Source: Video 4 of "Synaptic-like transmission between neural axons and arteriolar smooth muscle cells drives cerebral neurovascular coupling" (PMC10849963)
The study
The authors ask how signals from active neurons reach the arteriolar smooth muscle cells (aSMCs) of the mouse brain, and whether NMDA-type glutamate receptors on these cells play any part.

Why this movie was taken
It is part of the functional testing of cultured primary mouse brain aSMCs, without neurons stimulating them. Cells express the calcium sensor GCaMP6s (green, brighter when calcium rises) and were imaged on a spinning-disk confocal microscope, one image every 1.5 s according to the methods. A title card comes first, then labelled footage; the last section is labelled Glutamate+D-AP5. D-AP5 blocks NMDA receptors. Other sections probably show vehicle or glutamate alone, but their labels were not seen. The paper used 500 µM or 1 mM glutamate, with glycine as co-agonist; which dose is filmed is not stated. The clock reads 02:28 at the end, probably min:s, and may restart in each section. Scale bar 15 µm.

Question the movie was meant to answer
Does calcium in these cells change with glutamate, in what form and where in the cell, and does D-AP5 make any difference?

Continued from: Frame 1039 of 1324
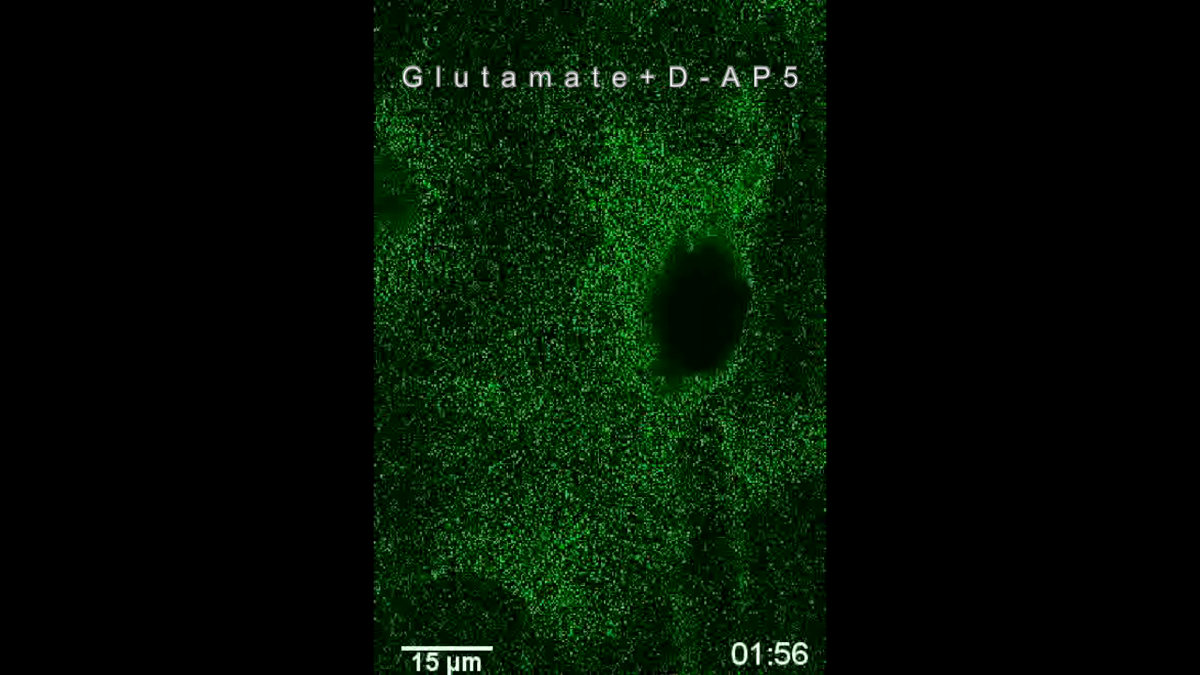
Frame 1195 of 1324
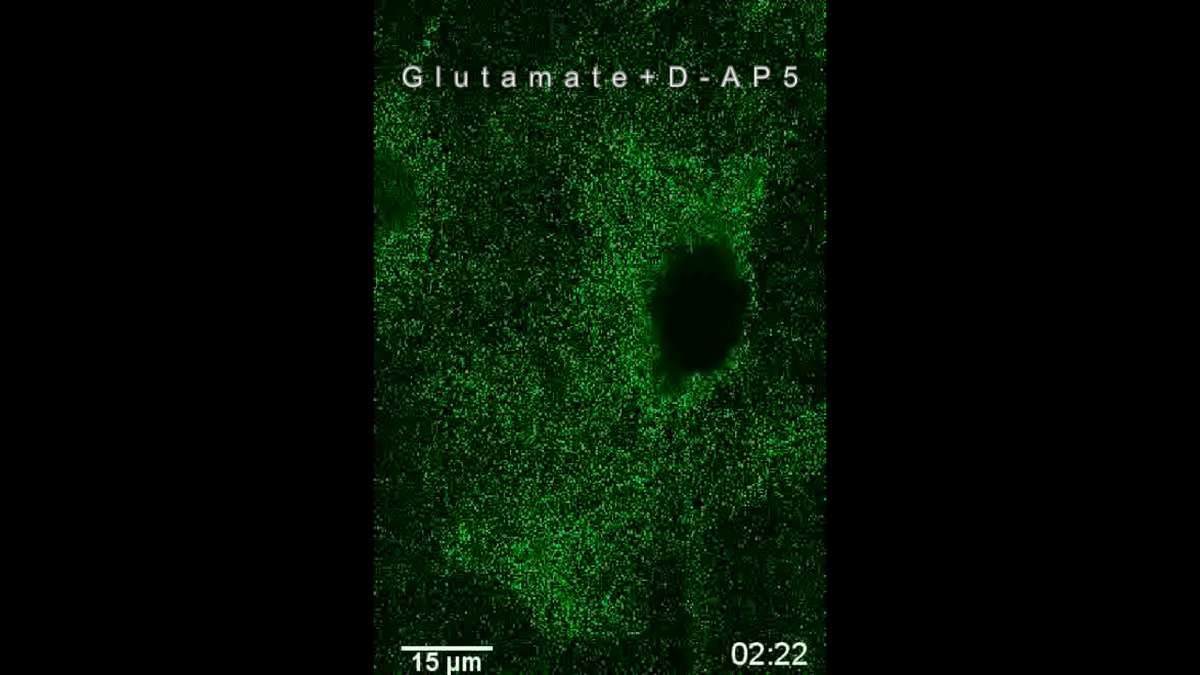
With glutamate and D-AP5 still present, the smooth muscle cell becomes active again, mainly in its lower patch. The soft patch near the upper margin brightens once more at 01:57, and a faint spot shows in the thin cytoplasm at 02:05. At 02:09 a small GCaMP6s spot, about 2–3 µm across, appears in the lower patch roughly 28 µm from the dark oval and fades within about a second. A weaker one follows nearby at 02:12, and at 02:14–02:16 the first site fires again. The whole patch then brightens, peaking at 02:17 about 40% above its level a few seconds before the first spot, and is still raised at 02:22. No wave crosses the cell, the neighbour does not flare, and no contraction is visible.

Repeated small foci followed by a lobe-wide rise suggest that release sites there recruited one another, or that calcium entry into that lobe increased. A similar slow rise of this patch occurred under vehicle, so it needs no glutamate and is probably spontaneous store release or another channel, though incomplete NMDA receptor block is possible. It also shows that sensor and calcium supply still work, which argues against bleaching or complete store depletion as explanations for the quiet before it. Receptor desensitization remains open.

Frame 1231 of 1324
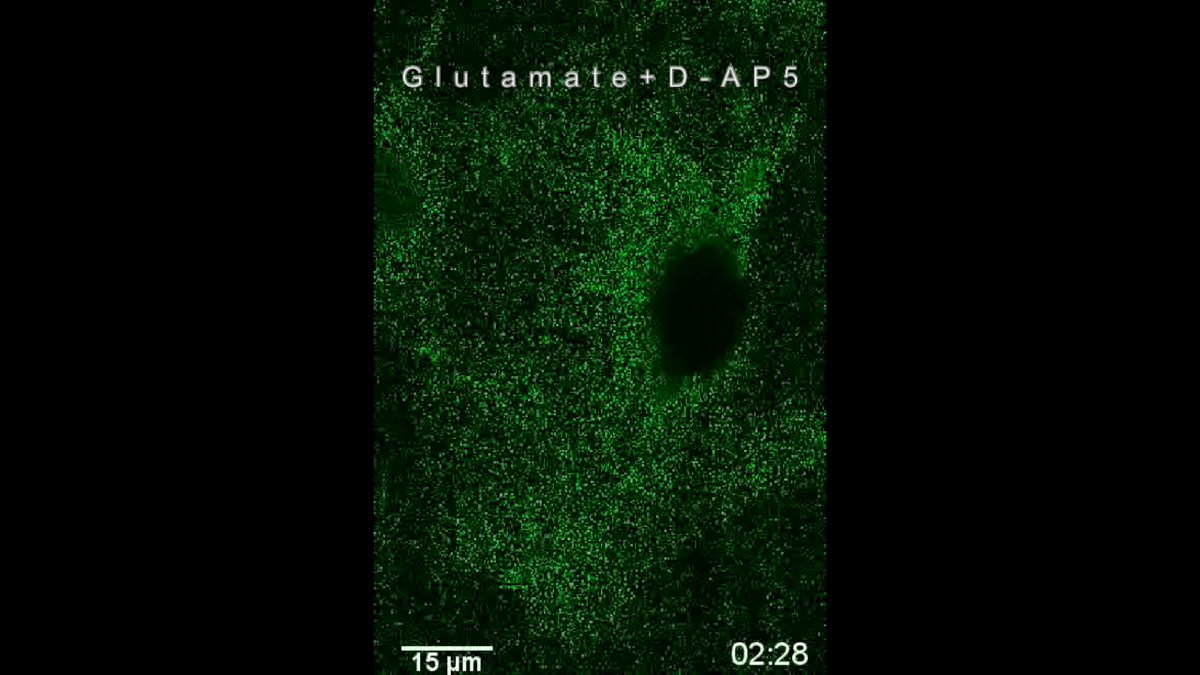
With glutamate and D-AP5 present, the smooth muscle cell ends the recording with weak but spreading activity. The lower patch falls back toward its earlier level by 02:26, ending its slow rise, after a GCaMP6s spot about 2–3 µm across at 02:23, roughly 24 µm from the dark oval, that is gone by 02:24. In the thin cytoplasm, the farther site that rose twice under glutamate brightens again from 02:24 to 02:28, as a diffuse patch about 10 µm wide at about 1.8 times its usual level. A tiny speck farther out also flickers between 02:26 and 02:28. No wave forms, and no contraction is visible.

Across the movie, vehicle and D-AP5 both show modest foci, up to about 1.8 times the local level, whereas glutamate gives rises of up to 3.4 times, some lasting tens of seconds, partly at the same places. That fits glutamate strengthening sites that are already active, with NMDA receptors supplying or triggering the extra calcium, on top of spontaneous release from stores or other channels. Because one cell was followed in sequence and its lasting rises had waned before D-AP5, desensitization still needs separate time-matched controls.

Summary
Arteriolar smooth muscle cells use calcium to set vessel diameter: a cell-wide rise drives contraction, while local signals can act differently. The filmed cell is tdTomato-positive, so it belongs to the smooth muscle lineage, and it is spread flat in culture. Under vehicle (00:05 to 00:32) it already made local GCaMP6s events: a focus about 7 µm from the dark oval at 00:14–00:15, 00:19–00:21 and 00:29–00:31, another at 00:26–00:30, and a slow rise of its diffuse signal. With glutamate, the first of these sites flared again at 00:37, brighter and longer, while a region beyond the oval's upper end stayed raised from 00:36 to about 01:08. In the thin cytoplasm, one focus lasted from 00:47 to about 01:10, and a farther one rose at 00:44–00:50 and 01:07–01:12. These rises subsided, but short foci followed at 01:18 and 01:21. With D-AP5 (labelled from 01:30) the cell was nearly quiet until about 01:56, apart from a spot at 01:30 and a flickering patch near its upper margin. It then made small foci at 02:09, 02:15 and 02:23, a slow rise of the lower patch peaking at 02:17, and a diffuse rise at a former glutamate site from 02:24. No wave or contraction was visible.

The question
The movie answers this partly. With glutamate, calcium changed as local, asynchronous and partly recurring rises, near the dark oval and in the thin cytoplasm (frames 508 and 664). They reached 2 to 3.4 times the local level, some for tens of seconds, against about 1.8 times for a few seconds under vehicle (frame 349). With D-AP5, peaks returned to about the vehicle size and no focus lasted as long (frames 1039 to 1231), which fits NMDA receptors supplying or triggering the extra calcium; functional, AP5-sensitive NMDA receptors are reported in human pulmonary artery smooth muscle (PMC8050278). It is not proof. This is one cell treated in sequence, spontaneous activity is present in every section, the vehicle section is about half as long as the others, the lasting rises had waned before D-AP5 (frame 883), and activity partly returned in D-AP5. The movie cannot separate entry through the receptors from store release that entry triggers. The clock gives one second per image where the methods give 1.5 s, and the two scale bars disagree by about a quarter, so durations and sizes are approximate.

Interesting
1. The largest response to glutamate came from a neighbour without tdTomato, which flared from 00:36 to about 30 µm wide by 00:42 and then dimmed over about 30 s. It may be another cell type, or smooth muscle in which Cre did not act. The response is clear; the cell's identity is not. Test: compare many tdTomato-positive and -negative cells, then stain each for GluN1, contractile proteins and markers of other cell types.

2. Glutamate's first focus arose where the cell had already fired under vehicle (00:20, then 00:37), and a far glutamate site rose again in D-AP5 (from 02:24). Glutamate may strengthen existing release sites, such as membrane–store contacts, rather than create new ones. Moderate confidence, given few repeats. Test: faster TIRF imaging, calcium-free bath, IP3 or ryanodine receptor block, and mapping of GluN1.

3. The lasting glutamate rises waned after about 01:08, before D-AP5 was labelled, while brief foci continued. This could be receptor desensitization, partial store depletion or chance. Low confidence from one cell. Test: prolonged glutamate without D-AP5, D-AP5 before glutamate, and washout followed by a second glutamate dose.

